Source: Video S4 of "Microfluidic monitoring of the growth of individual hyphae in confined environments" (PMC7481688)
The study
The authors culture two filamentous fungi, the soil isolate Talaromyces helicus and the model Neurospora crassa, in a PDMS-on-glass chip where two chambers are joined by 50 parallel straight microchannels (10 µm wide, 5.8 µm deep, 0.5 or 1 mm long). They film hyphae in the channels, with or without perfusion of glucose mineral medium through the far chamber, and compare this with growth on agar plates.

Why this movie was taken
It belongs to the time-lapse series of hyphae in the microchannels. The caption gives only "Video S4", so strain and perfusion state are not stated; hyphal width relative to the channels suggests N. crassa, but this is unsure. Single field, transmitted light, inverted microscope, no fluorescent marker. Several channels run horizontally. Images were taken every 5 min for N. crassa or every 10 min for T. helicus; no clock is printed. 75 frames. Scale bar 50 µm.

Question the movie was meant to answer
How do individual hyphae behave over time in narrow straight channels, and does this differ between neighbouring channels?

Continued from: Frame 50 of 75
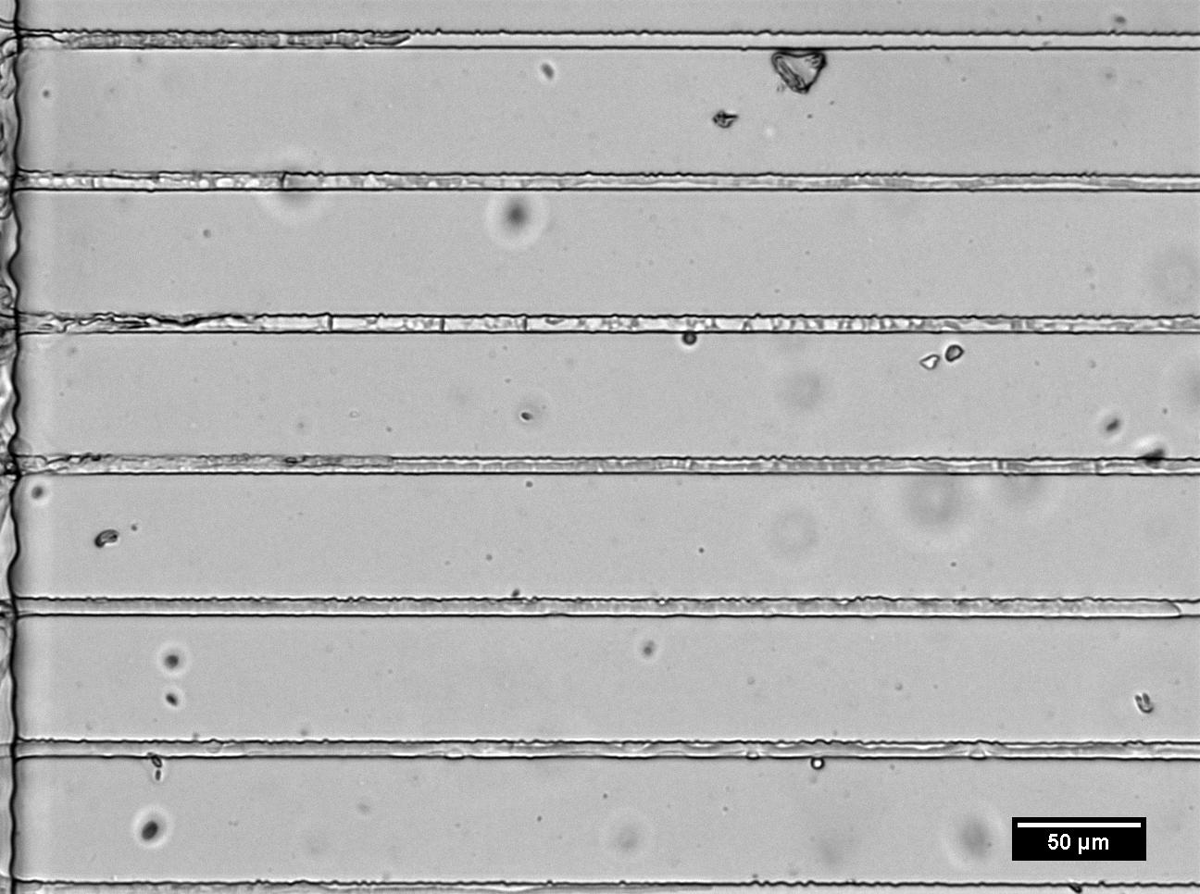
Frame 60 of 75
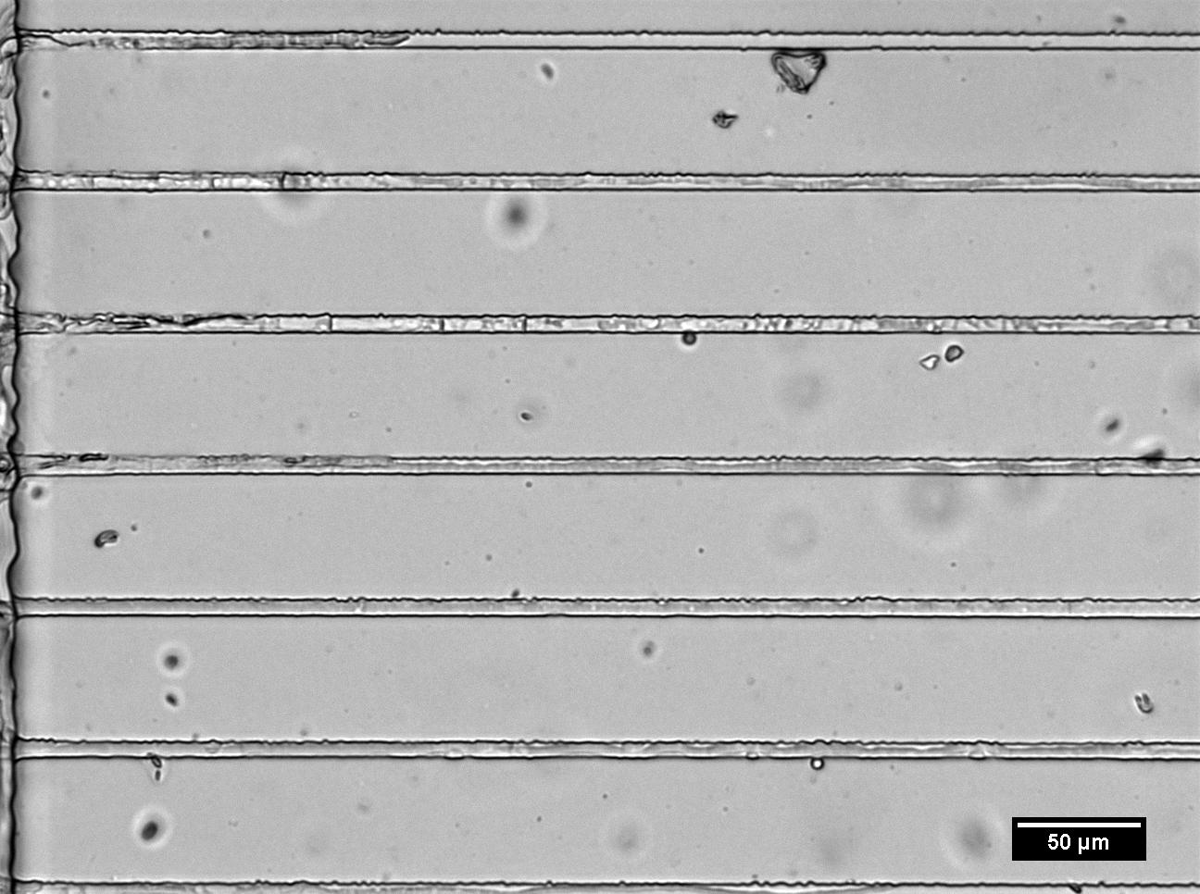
The first channel has probably admitted a newcomer. A front runs from its mouth along one wall, tapering between the wall and the old contents, from about 20 µm at frame 50 to about 65 at frame 53 and 85 at frame 56, then nearly stops near 90. The old contents behind it are pressed against the opposite wall and keep shifting; those ahead stay motionless. The fourth channel's dark contents yielded in much the same way before its newcomer emerged. No rounded tip is seen, however, so peeling of a shrinking dead hypha remains possible.

Extension also continues in the seventh channel, where the tip gains about 75 µm and has sped up to 7–8 µm per frame. It is another slow starter, like the second hypha. The fifth tip leaves the field by frame 51, so its later speed is unknown; no side branch appears behind it.

In the third hypha, the cross-lines hold their positions while the contents between them clump and the rounded compartments farther on become less distinct. Septa thus stay fixed while vacuoles and cytoplasm still rearrange. The fourth hypha instead grows smoother and its contents move much less after about frame 50, so activity in that older tube is probably falling.

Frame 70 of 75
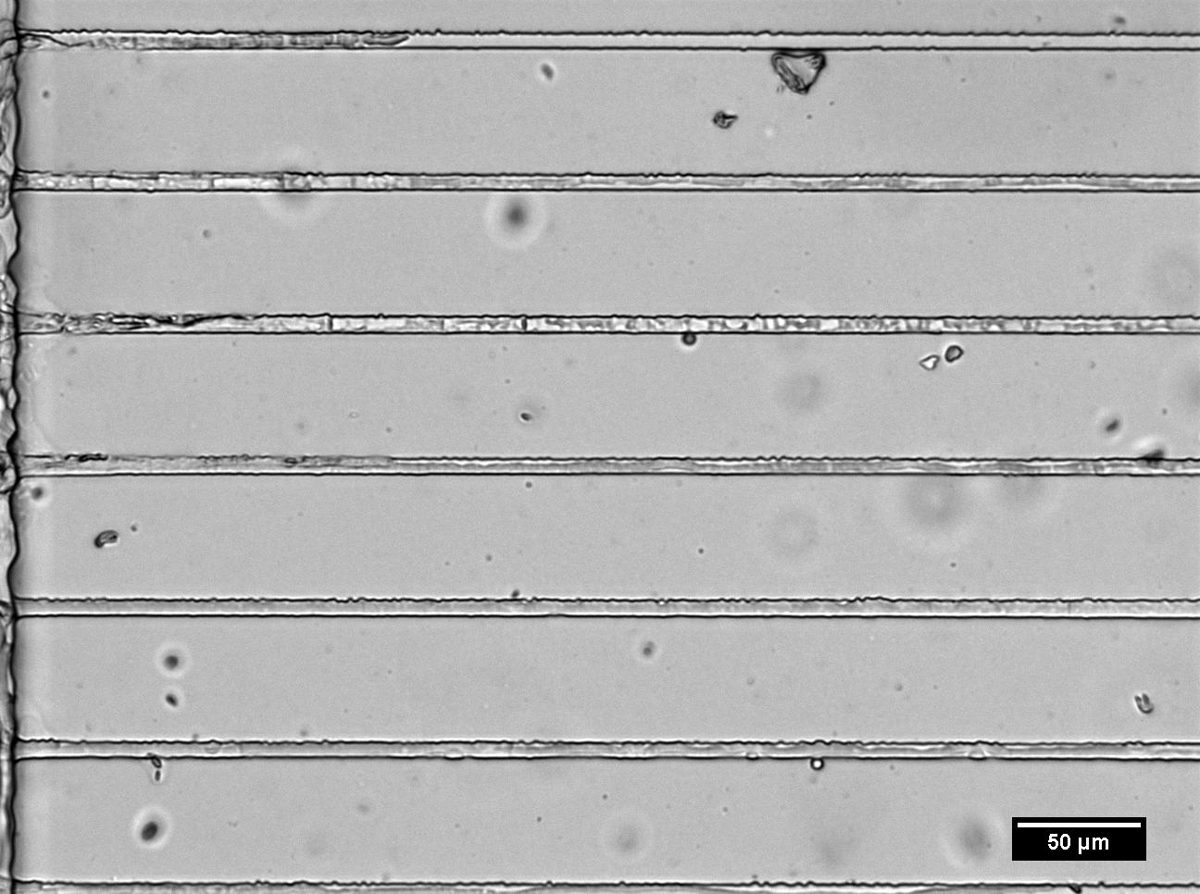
Tip growth continues only in the seventh channel, where the hypha gains about 65 µm, mostly at 7–8 µm per frame, pausing near the end. In the first channel the probable newcomer is almost stalled: its front creeps only about 5 µm, to 95 µm. The dead hypha, still filling the channel ahead, probably blocks it. Contents behind the front move faintly, while the old ones ahead stay still.

Elsewhere, slow rearrangement goes on inside tubes already built. In the second hypha, two cross-lines about 32 and 80 µm from the chamber hold their positions while the bright compartments around them change length. They are probably septa, and their spacing of nearly 50 µm resembles the third hypha's. Compartmentalisation is therefore probably a common feature of older tube here, not only a response to the third hypha's collapsed base.

In that third hypha, the outer two of the three close cross-lines stay sharp while the middle one becomes fainter. A septum is unlikely to dissolve, so contents pressing against it may hide it; it is the least certain of the three. Farther on, rounded compartments become distinct again. Vacuoles probably keep remodelling there, but this does not prove that cytoplasm still flows through. The fourth to sixth tubes are quieter and show no branches.

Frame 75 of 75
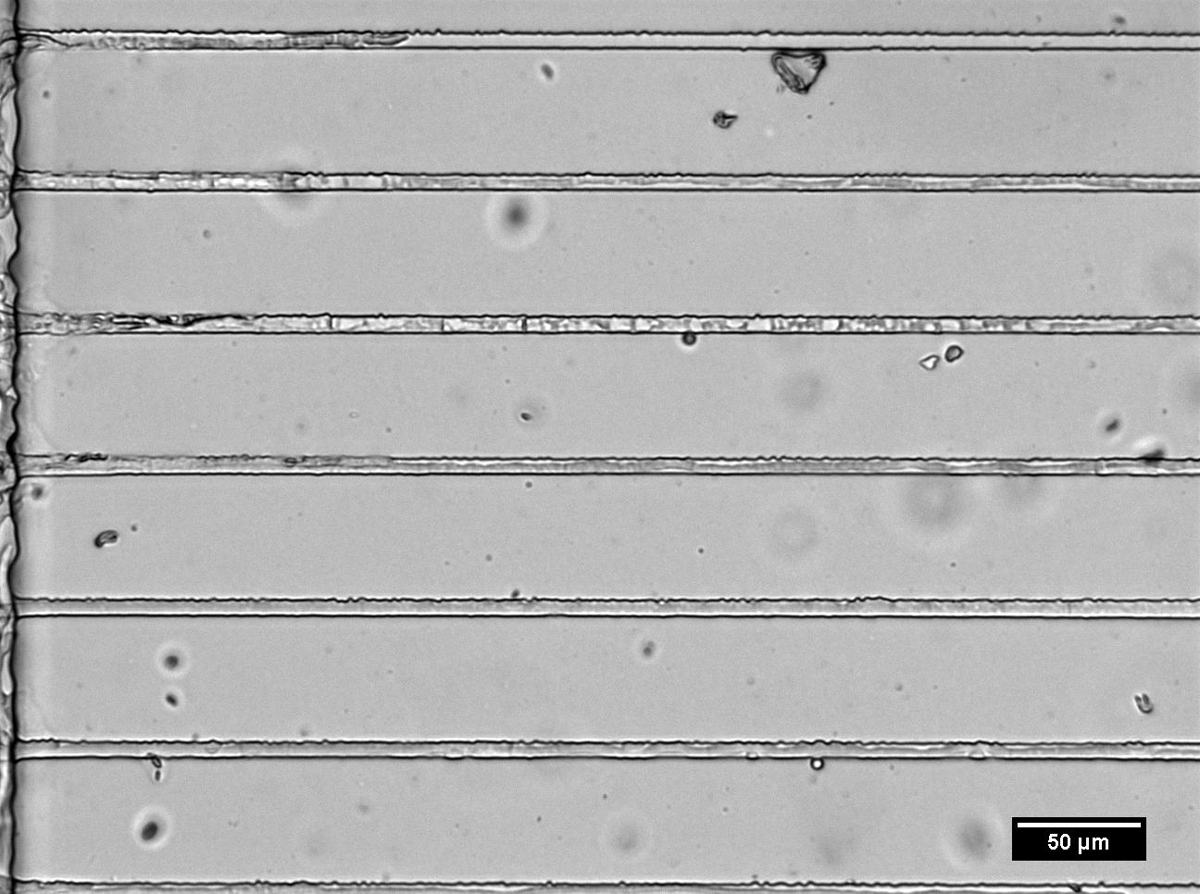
Two fronts still move as the movie ends. The seventh hypha resumes after its pause and gains nearly 30 µm, reaching about 460 µm at up to 9 µm per frame. In the first channel, the probable newcomer breaks its stall: the front advances from about 95 to 113 µm, and clear material fills part of the channel just behind it where the old contents gave way. The dead hypha's own tip has not moved.

The older tubes keep rearranging their contents, with no branch in view. In the third hypha, the middle cross-line is distinct again at its old position, about 45 and 33 µm from its two neighbours. A real septum hidden for a time by the contents pressed against it would do this, so it is no longer the doubtful one. Rounded compartments, probably vacuoles, still shift between and beyond these lines. In the second hypha the cross-line about 80 µm in stays put; the nearer one is now less clear.

Over the whole series, identical channels held two arrested hyphae that were pushed aside from behind, one hypha that grew on past a collapsed base, two slow starters and a fast late entrant. Geometry guided these tips but did not set their fate or speed; hyphal condition and supply from the mycelium probably did.

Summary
Hyphae extend at the apex, where turgor and vesicle delivery add membrane and wall, while older tube behind becomes vacuolated and septate. At frame 1, four hyphae already occupied the six channels in view. The first never advanced; from about frame 48 a front entered behind it, probably a newcomer, reaching about 85 µm by frame 56, stalling, then 113 µm at the end. The fourth was also arrested, but by frame 8 a newcomer slipped past it at about 19 µm per frame. The third grew on beyond a base that shrank and collapsed, leaving the field by about frame 13. The second wavered between 6 and 12 µm per frame, then reached about 15–16 by frame 30. The sixth entered at frame 3 and kept about 14–21. The fifth entered at frame 33 at about 28–32, slowed to about 20 after frame 47 and was gone by frame 51. A seventh, visible from frame 30, sped up from 3 to 7–9 and was still growing at frame 75. Fixed cross-lines, probably septa, divided the second and third tubes while contents rearranged around them. The series spans about 6 h at 5 min per frame or 12 h at 10 min. The channels measure about 6.5 µm wide by the scale bar, against 10 µm stated, so absolute speeds remain uncertain; comparisons between channels do not.

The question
Hyphae mostly followed their channels, and thinner ones bent from wall to wall without obvious slowing. Neighbours clearly differed in entry time, speed and fate: compare frames 1, 7, 17, 27, 30, 40, 53 and 75. No side branch was seen. The movie therefore answers the question partly: it shows differences between neighbours, but not their cause. Similar geometry makes hyphal condition or supply from the mycelium likely explanations, without measuring either. Unknown strain, interval and perfusion, few hyphae, no unconfined control and tips leaving the field prevent wider conclusions. The seventh channel is mostly cut off by the field edge, so only its upper side was followed.

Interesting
The third hypha outgrew its collapsed base. A plugged septum may have spared the apical side, as apical compartments of Aspergillus niger often survive cutting behind them [PMC5519613]; alternatively, a living hypha bypassed a dead one, as in the fourth channel. I am sure of the collapse, but not of the connection. Membrane and wall dyes with confocal imaging, or laser-cutting a base, would separate these.

The second and seventh hyphae both sped up more than twofold along straight, unchanging channels, while the fifth slowed. Bright contents, probably vacuoles, rearranged behind the second, and vacuole expansion may supply volume cheaply, but focus altered contrast. I am confident of the speed changes, not their cause. Vacuole and vesicle markers plus osmotic shifts, at constant focus, would test it.

A newcomer passed the arrested hypha in the fourth channel within a few frames, whereas the probable newcomer in the first was slowed and had not passed by the end. The first dead hypha may have been stiffer or fitted its channel more tightly, or the newcomer pushed less hard. Passage in the fourth channel is clear; a living newcomer in the first is likely, not proven. Viability and membrane dyes in many channels, with hyphae killed deliberately, could compare entry rates and speeds.

